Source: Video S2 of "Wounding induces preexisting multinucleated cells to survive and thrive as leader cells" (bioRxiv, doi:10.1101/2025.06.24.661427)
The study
The authors scratch confluent sheets of MDCKII cells (dog kidney epithelial line) and follow cells with more than one nucleus, asking what becomes of them in intact and wounded sheets and whether Akt signalling plays a part.

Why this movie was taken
It follows a multinucleated cell near a scratch wound. The cells carry a p21-promoter RFP reporter (red), which reports p53 transcriptional activity; grey is brightfield. Multinucleation was judged from brightfield. The text cites Video S2 for scratched sheets and for scratched sheets in 50 µM LY-294002, a PI3K inhibitor that suppresses Akt activation. The inhibitor condition is most likely, but no label in the frames confirms it. Single panel; at the start the sheet is at the top and the cell-free wound below. Printed clock (hh:mm) runs from 00:00 to 06:00. Methods give 15-min intervals, which does not match the file's frame count. Scale bar probably 20 µm, as in the related figure.

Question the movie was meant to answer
What happens to an RFP-positive multinucleated cell near a scratch wound over six hours, probably with PI3K/Akt signalling inhibited?

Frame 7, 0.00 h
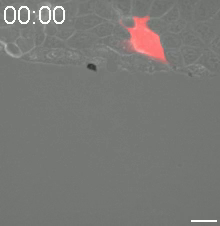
An MDCKII epithelial sheet borders a fresh scratch, and one cell in it is reporting strong p53 activity. A title card names this wound the scratch control, so PI3K signalling should be intact here. In such sheets, cadherin junctions couple neighbours mechanically and contact restrains their movement. A wound frees one side, and edge cells normally extend Rac- and actin-driven lamellipodia, grip the substrate through integrins and pull followers along. PI3K supports this by making PIP3, which recruits and activates Akt, also a survival kinase.

Failed division or fusion can leave a cell multinucleated; in other work, extra centrosomes then stabilise p53, which induces p21 and arrests the cycle (PMC5287111). Other epithelial studies found that p53/p21-high cells can become wound leaders and are later eliminated by competition; leader cells in general raise integrin β1, PI3K and Rac1 (PMC9091983). The movie asks whether this cell migrates, stays or is lost, first without inhibitor.

For now the sheet looks barely mobilised: its margin is fairly smooth, without broad lamellipodia. The reporter-positive cell sits just behind the flattened marginal cells, its angular outline drawn to points between neighbours, so it is probably still held by junctions. Its tapered end approaches the wound, and a faint fringe on one flank may be a thin protrusion beneath a neighbour. The bright RFP hides its nuclei, so multinucleation cannot be confirmed here.

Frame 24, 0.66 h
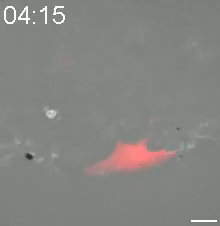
The reporter-positive cell is migrating strongly with the sheet, and over the first two hours it became part of a local bulge at the wound front. It covered roughly 40 µm in the first 1.5 h while the margin on one side lagged, then slowed as that side caught up. A flattened marginal cell stayed ahead early on, so this cell may have pushed from behind rather than led.

Its base spread into thin wings along the wound, probably lamellar protrusions gripping the substrate, while its narrow rear shortened into concave points and threads, consistent with actomyosin retraction against remaining attachments. RFP stays bright, though a stable reporter lags p53. The cell neither rounds up nor blebs.

Because this is the control wound, such movement shows what a strongly p53-reporting cell can do with PI3K signalling available. The faint fringe on its flank looks like a separate, weakly reporting neighbour, since it rounds into its own outline by 00:45. One round outline about 7 µm across shows through the RFP between 00:30 and 01:15 and could be a nucleus or a vacuole; a second is not resolved. Defocus now hides the junctions and the exact front.

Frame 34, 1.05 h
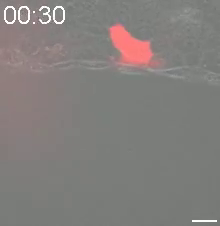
The reporter-positive cell ends the six hours as the apparent leader of a finger-like advance. From 04:15 to 05:30 its body moved roughly 30 µm into the wound, faster than the margin on either side, which bent back from it. It withdrew one lateral wing, then rebuilt a broad, thin front behind which a single tail stretched. This change from spreading along the wound to front-rear polarity probably reflects Rac-driven protrusion at the free edge and Rho-myosin contraction behind, with the tail perhaps still attached to followers. By 06:00 its front had left the view. High p53 reporter output therefore did not prevent migration in this control wound, and no rounding, extrusion or death is visible.

A weakly positive cell behind also advanced and became clearer, though focus may contribute.

The clock then restarts on a second control wound with a different reporter-positive cell, so this is not a retreat of the first. The new cell, compact at 00:00, lies just behind a flattened margin. By 00:30 it lengthens from about 24 to 32 µm toward the wound, and a faint RFP-filled fringe spreads from its base. Its nuclear number is unresolved.

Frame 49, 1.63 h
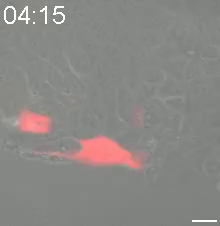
The second control wound's reporter-positive cell advances with the whole sheet, about 85 µm from 00:30 to 04:15, fastest between about 02:15 and 03:45 at roughly 30 µm per hour. Unlike the first cell, it begins slowly and speeds up later, so reporter-positive cells do not share one timetable after wounding. Without a fixed mark, stage drift could inflate the distance.

Until 02:15 the cell stays elongated toward the wound. Its rear then shortens faster than its front advances, and by 04:15 it lies along the margin with a thread roughly 40 µm long on one flank. Myosin contraction probably pulls in the rear while basal protrusions or retained junctions hold the sides. The margin lags on the thread side at 03:00, but on the other side neighbours are as far forward or farther, so the cell is not yet leading alone.

Borders behind it become visible, some aligned with the advance, suggesting coupled followers. A second reporter-positive cell brightens, through p53 activity or better focus.

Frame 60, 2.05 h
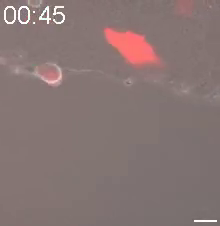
The reporter-positive cell becomes a stretched part of the margin instead of a finger leader. From 04:15 to 06:00 it advances about 25-30 µm while its front-to-rear depth falls from roughly 25 to 15 µm, leaving a low spindle with a thin wing on each side. A weakly positive cell behind advances at least as far, and by 06:00 the margin on one flank lies ahead, so the sheet is moving collectively. Followers probably press on its rear while tension along the edge, perhaps actomyosin, and lateral attachments stretch it sideways. It neither leaves the sheet nor dies.

Another strongly reporting cell comes into view behind it from 05:00, also spread and intact, so high p53 output is compatible with survival at more than one depth of this control sheet.

The clock restarts again on a third control recording with a different scale. An angular, bright reporter-positive cell behind the margin moves about 18 µm toward the wound by 00:45 and already lengthens, alongside the advancing sheet. A rounded, weakly positive cell at the edge may be poorly attached, mitotic or injured.

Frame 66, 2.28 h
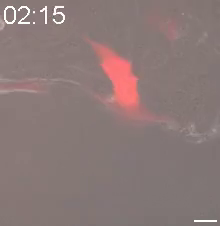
The reporter-positive cell pushes a front out to the wound while its rear stays anchored. From 00:45 its bright front advances steadily, about 40 µm in 90 minutes, but its rear tip gives up only about 10 µm, so the cell stretches from roughly 40 to more than 70 µm and narrows. From about 01:00 a thin fan of RFP-filled cytoplasm spreads from its base, reaching the margin and widening along it, probably Rac-driven lamella gaining integrin grip. By 02:15 the rear of the cell body has drawn forward, leaving a dim, tapered tail, as expected if myosin pulls against adhesions or junctions still holding there.

The margin on one flank advances at least as far and stays ahead, while the other lags, so the cell joins the front within a collective advance. A weakly positive cell behind also moves forward.

The rounded edge cell flattens by 01:30 and becomes a spindle along the margin, without visible division or death. It was therefore probably poorly spread rather than dying or mitotic.

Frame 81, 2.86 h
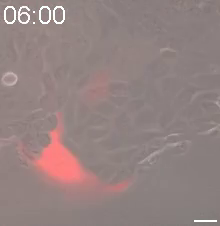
The reporter-positive cell has turned from a member of the front into the apparent leader of a finger-like advance. Its body moves about 70 µm toward the wound and about 50 µm sideways; it nearly pauses until 03:00, then travels at roughly 20-25 µm per hour. The flank that was ahead at 02:15 stalls and is overtaken between about 03:15 and 04:00, and the opposite flank stays behind as a smooth, concave edge, possibly under actin-cable tension.

The anchored tail lets go during the pause: by 03:00 it has shortened into a blunt, forked rear, probably as myosin pulls it off adhesions or junctions, and faster movement follows. From 05:30 the base spreads further along the margin, with blurred RFP-filled cytoplasm ahead of it, probably lamella, while the rear thins again into a neck and tail. By 06:00 the cell spans roughly 80 µm along the edge.

The weakly positive follower advances about 50 µm with a similar sideways shift. A rounded, unlabelled cell nearby moves forward but hardly sideways, so the oblique course is not stage drift; leader and follower probably stay mechanically coupled. Strong p53 reporting again coexists with leading, without visible death or extrusion, in a control wound. Nuclear number remains unresolved.

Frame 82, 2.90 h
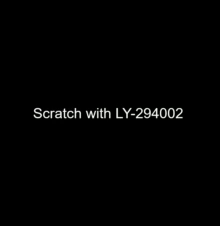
No cells are shown here: a title card names the next condition, a scratch with LY-294002. The three wounds before it ran under a scratch-control card. They show that strongly p53-reporting cells can join or lead the front with PI3K/Akt signalling available, though they do not show that this signalling is required.

The coming cells can test that. In other epithelia, losing PIP3 weakens Rac-driven lamellipodia and front-rear polarity, and in a lens wound model PI3K p110α drives collective migration without needing Akt (PMC9658457), while losing Akt activity removes survival signals. Reporter-positive cells might therefore stall, fall behind their neighbours, or be extruded or die. If the whole sheet slows, the effect is general; if only these cells fail, they depend more on PI3K. At 50 µM LY-294002 also inhibits mTOR and DNA-PK, so a change would not implicate Akt alone.

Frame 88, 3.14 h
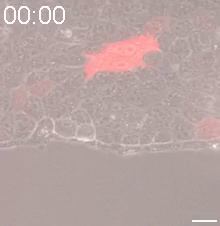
In the recording that follows the LY-294002 card, so presumably with PI3K inhibited, a strongly p53-reporting cell begins embedded in the sheet. It is probably multinucleated: two oval outlines enclose darker spots, likely nuclei with nucleoli, the first such support here. It spans about 60 µm and is much larger than its neighbours, as expected if failed division or fusion left it with extra genomes. Its edge bows inward around neighbours and ends in points between them, suggesting intact junctions and tension.

The cell lies about 60 µm behind the margin, several rows back, whereas the earlier cells began nearer the front. Failing to lead would therefore not by itself show a drug effect; its movement relative to neighbours is the better test. Weakly reporting cells, one near the margin, offer a comparison.

The margin has only a narrow flattened rim, but the untreated sheet also started smooth, so inhibition cannot yet be judged.

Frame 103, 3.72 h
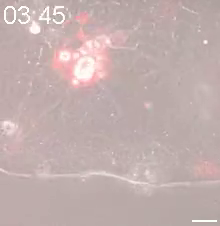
The strongly p53-reporting cell, probably multinucleated, dies inside the sheet without reaching the wound. Until 02:30 it stays spread and angular, shifting about 20-25 µm sideways but hardly forward. The margin and a weakly reporting cell near it advance roughly 25-30 µm, mostly before 01:45, so the sheet can still move and the bright cell falls behind.

Between 02:30 and 03:15 it contracts into a refractile mass of blebs, and by 03:45 swollen vesicles and RFP-filled fragments surround it. This speed and fragmentation fit apoptosis, in which caspases typically activate ROCK and myosin pressure forms blebs; mitotic rounding would leave a smooth sphere. Retained RFP argues against immediate lysis. Its blurred halo suggests it is lifting upward, probably being extruded, while threads still hold its sides.

Losing Akt survival signalling could tip a p53-stressed cell into death, though competition or other LY-294002 targets could too. A weakly reporting region nearer the margin also contains a rounded, refractile cell, so death may not be unique to this one.

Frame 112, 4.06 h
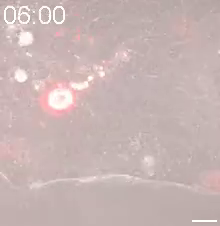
The dying cell is being cleared from the sheet. By 04:45 its blebbing mass has condensed into a smooth, refractile oval, about 20 µm across by 06:00, that still holds RFP. Apoptosis followed by extrusion remains the best reading: its membrane is probably still largely sealed, with no secondary lysis yet. An RFP-filled fragment, probably an apoptotic body, separates and is gone by 04:45. The corpse moves about 30 µm sideways and toward the wound, stretching a beaded, vesicle-laden strand behind it, probably membrane still tethered where the cell was attached. Unlabelled rounded bodies nearby shift in the same direction, so this is passive drift, not migration. No hole is evident behind it, so neighbours have probably closed the gap.

The margin barely advances and becomes a concave arc, possibly under actin-cable tension, while weakly reporting cells gain roughly 12-15 µm. Slowing may therefore be general, whereas death befell the strong reporter. Its deeper starting position and the absence of a matched control still prevent assigning this to Akt loss.

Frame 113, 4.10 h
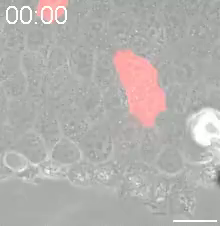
A second wound begins here, presumably still with LY-294002 because no new title card has appeared, so this is a different cell and not the recovery of the one that died. A strongly p53-reporting cell sits intact in the sheet, about 35-40 µm long, with an angular outline that suggests junctions still hold it among its neighbours. Its saturated RFP hides the nuclei, so multinucleation cannot be checked.

Its tapered end lies roughly 25-30 µm from the margin, closer than the previous cell began, which makes it a fairer test against the untreated cells. Another strong reporter lies deeper in the sheet.

The margin is ragged and granular, with rounded, poorly spread cells and no broad lamellipodia, probably reflecting fresh scratch damage as much as PI3K inhibition. A refractile, RFP-negative rounded cell near the edge may be injured or dying already, so any later death must be judged against that background.

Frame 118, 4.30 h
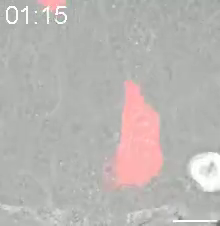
The strongly p53-reporting cell is migrating toward the wound, so if LY-294002 is present, it has not blocked migration at this stage. Its front advances about 25-27 µm in 75 minutes but its rear only about 14 µm, stretching it from roughly 35 to nearly 50 µm. The rear stays put for the first 15 minutes, then follows and narrows, while the base broadens with a faint RFP-filled fringe on one flank. This fits protrusion and adhesion at the front with myosin drawing in the rear, probably through residual PI3K or PI3K-independent Rac activity.

The refractile rounded cell moves forward about 20 µm, probably carried by the advancing sheet. Drift may contribute, but the deeper reporter does not move forward, so drift is unlikely to explain it all. The rounded marginal cells lose their distinct outlines, probably flattening, though defocus contributes.

Curved outlines inside the bright cell could be nuclei. It shows no blebbing or rounding, so p53 reporting with presumed inhibition does not bring immediate death.

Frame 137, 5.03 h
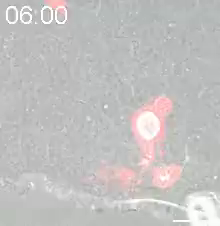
The strongly p53-reporting cell dies just short of the wound after migrating toward it. At 02:00 its base splits into two legs around a concave arc, suggesting that contraction between remaining adhesions had overtaken protrusion. By 02:45 the body blebs and the tail breaks into RFP-filled pieces. By 03:30 a refractile core has condensed, settling as an oval about 12 µm across, while fragments remain near the former front, probably held by adhesions, and dim by 06:00. This again fits apoptosis, with fragments leaking, clearing or being engulfed.

The margin smooths into an arc and on one flank recedes roughly 10-14 µm, perhaps through edge tension and weakened protrusion. The rounded RFP-negative cell moves the other way, so drift alone cannot explain this.

Starting nearer the wound did not save this cell, which supports PI3K-dependent survival after similar untreated reporters lived. The deeper reporter persists, however, so high p53 output under presumed inhibition is not invariably lethal within six hours. Few cells and LY-294002's other targets limit attribution to Akt.

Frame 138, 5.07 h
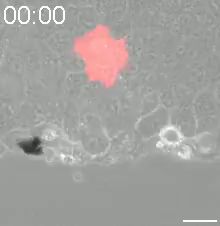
A third wound begins here, presumably still with LY-294002, so the intact reporter-positive cell is a new one and not a recovery of the cell that died. It reports strong p53 activity and lies spread in the sheet, about 32 by 37 µm. Its outline is drawn into several points between shallow concave sides, so junctions probably still hold it under tension from neighbours. A paler round area inside may be one nucleus, but RFP hides the rest and multinucleation cannot be confirmed.

Its nearest tip is roughly 40-45 µm from the margin, between the starting positions of the two cells that died, and it shows no elongation toward the wound yet.

The marginal cells are RFP-negative and several are rounded, refractile or blebbed, with no broad lamellipodia. This probably reflects scratch damage at this early time. If these survive while the reporter dies, selective dependence on PI3K survival signalling becomes more likely.

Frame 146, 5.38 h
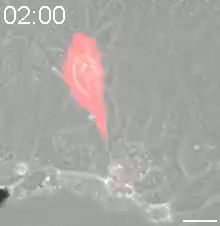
The strongly p53-reporting cell first stretches toward the wound, then pulls in its body abruptly. In the first 75 minutes its front gains about 8 µm while its rear slips back slightly, although the margin advances roughly 15-25 µm. It therefore falls behind, probably held by junctions or adhesions, despite some residual protrusion.

By 01:45 its front thins into a strand pointing toward a faint RFP-containing patch at the margin, which becomes clearer by 02:00. The patch is probably a separate, weakly reporting marginal cell: it is granular and refractile, and at 02:00 a gap without RFP lies between it and the strand, though a very thin connection cannot be excluded. Its roughening may mean that it is stressed or losing attachment too.

Between 01:45 and 02:00 the rear moves forward about 11 µm, the body narrows, and a refractile arc appears inside, while a bright thread projects from one flank, probably a retraction fibre. Myosin-driven retraction is likely thickening the cell, though sharper focus may contribute. This could be migration or the start of collapse; without blebs or fragments, it is not yet death.

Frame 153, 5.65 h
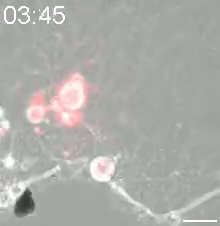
The strongly p53-reporting cell dies inside the sheet, so its earlier contraction was the start of collapse. Within 15 minutes of 02:00 it pulls in its long front and becomes a blebbing mass. By 02:45 an RFP-filled piece has split off, and by 03:15 the core is a smooth, refractile body. This sequence again fits apoptosis, probably with caspase-activated ROCK driving the blebbing. Another RFP-filled piece, perhaps the lobe that capped the core at 03:00, lies nearer the margin at 03:15 and 03:30. By 03:45 RFP lies against the core instead, and a rounded, faint outline marks where the piece was. It may have been drawn back on a tether, or have swollen, leaked or been taken up by a neighbour.

The weakly reporting marginal cell collapses separately: it stays behind at the edge, blebs from 02:15 and becomes a sphere about 14 µm across. It is probably dying too, so death under presumed inhibition is not confined to strong reporters. The margin stalls into taut, straight edges and recedes beside this cell, while most of the sheet stays spread. All three strong reporters followed closely under presumed inhibition have now died, supporting PI3K-dependent survival.

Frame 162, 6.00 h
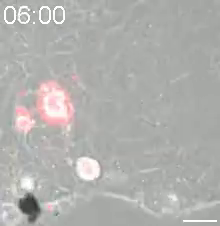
The sheet closes around the dying cells while the strong reporter stays a corpse. By 04:15 its pieces gather into one granular, refractile mass, still about 20-25 µm across and holding RFP at 06:00, so its contents have not been lost by lysis. The weak reporter remains a smooth sphere for more than two hours without dividing, which favours death over mitosis. Both bodies and the nearby fragment shift 9-11 µm sideways together while a distant corner of the margin stays put, so neighbours are probably carrying them.

The margin's stall was temporary: mostly after 04:45, the living sheet fills the notch, gaining roughly 10-20 µm, and leaves the sphere behind its edge. A rounded, faintly RFP-containing outline between core and wound loses its distinct border, perhaps as a neighbour spreads.

Presumed PI3K inhibition thus leaves most cells able to survive and advance, whereas the three strong reporters followed closely died. This favours selective survival dependence, though attribution to Akt remains unproven.

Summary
Cadherin junctions normally couple MDCKII cells while protrusion, adhesion and myosin contraction move the sheet into a wound. PI3K supports protrusion and, through Akt, survival. The file holds six recordings, three after a card reading "Scratch control" and three after a card reading "Scratch with LY-294002".

In the three control wounds, strongly p53-reporting cells stayed alive through 06:00. They spread thin fronts and drew in their rears. Two became apparent leaders of finger-like advances (04:15-05:30 in the first, by about 04:00 in the third), and one became a stretched part of the margin.

In the three wounds after the inhibitor card, the followed strong reporters collapsed at similar clock times: blebbing or abrupt withdrawal was visible by 02:45, 02:30 and 02:15. They fragmented and condensed into refractile bodies that kept RFP, which fits apoptosis; extrusion was probable but not directly resolved. Neighbours remained spread and apparently closed around the dying cells. Their margins stalled or receded locally, but the last one advanced again after 04:45. Inhibition thus probably removed survival support from p53-stressed cells without abolishing sheet movement.

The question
Largely answered for these cells. In control wounds, three strong reporters survived and joined or led the front (1.05, 2.05 and 2.86 h). With LY-294002, all three closely followed strong reporters died within six hours without reaching the wound edge (3.72, 5.03 and 5.65 h; persistent corpse at 6.00 h). The study's intact-sheet movie (Video S1) supplies a third comparison: a reporter-positive cell marked as having two nuclei blebs from about 03:45-04:00 and is labelled as eliminated, and a second strong reporter breaks up around 15 h. Death is therefore not peculiar to the drug. Wounding probably protects these cells through PI3K, probably Akt, and the inhibitor removes that protection.

It does not prove it: the numbers are small, starting positions differ, LY-294002 has other targets, and no card follows the first inhibitor recording to confirm the last two. Multinucleation was well supported in only one cell (3.14 h), because RFP hid most nuclei elsewhere.

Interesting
1. Migration and survival may be separable. The second inhibited cell advanced its front about 25 µm by 01:15, then died. All three collapses began within roughly 30-45 minutes of each other on the clock, perhaps as a survival protein decayed, whereas the two breakups in the intact sheet were hours apart. Confidence is moderate. Vary drug timing, also in intact sheets, while imaging an Akt activity sensor and a caspase reporter, and add an Akt-specific inhibitor.

2. Reporter brightness did not strictly predict fate. A deeper strong reporter persisted in the second inhibited recording, while a weak reporter in the third rounded and probably died. Position, ploidy or survival-protein levels might set the threshold. In other MDCK work, raised p53 makes cells die when crowded (PMC4848481), so room to spread at a wound could itself protect. Confidence is low. Track many cells with a nuclear marker, p53 output, cell area and caspase activity.

3. The margin stalled or receded near dying cells. Lost traction, edge tension or signals from dying cells could cause this, but weaker protrusion under inhibition could too. Confidence is low to moderate. Ablate single cells with and without inhibitor, or block caspases, while imaging myosin and substrate traction.

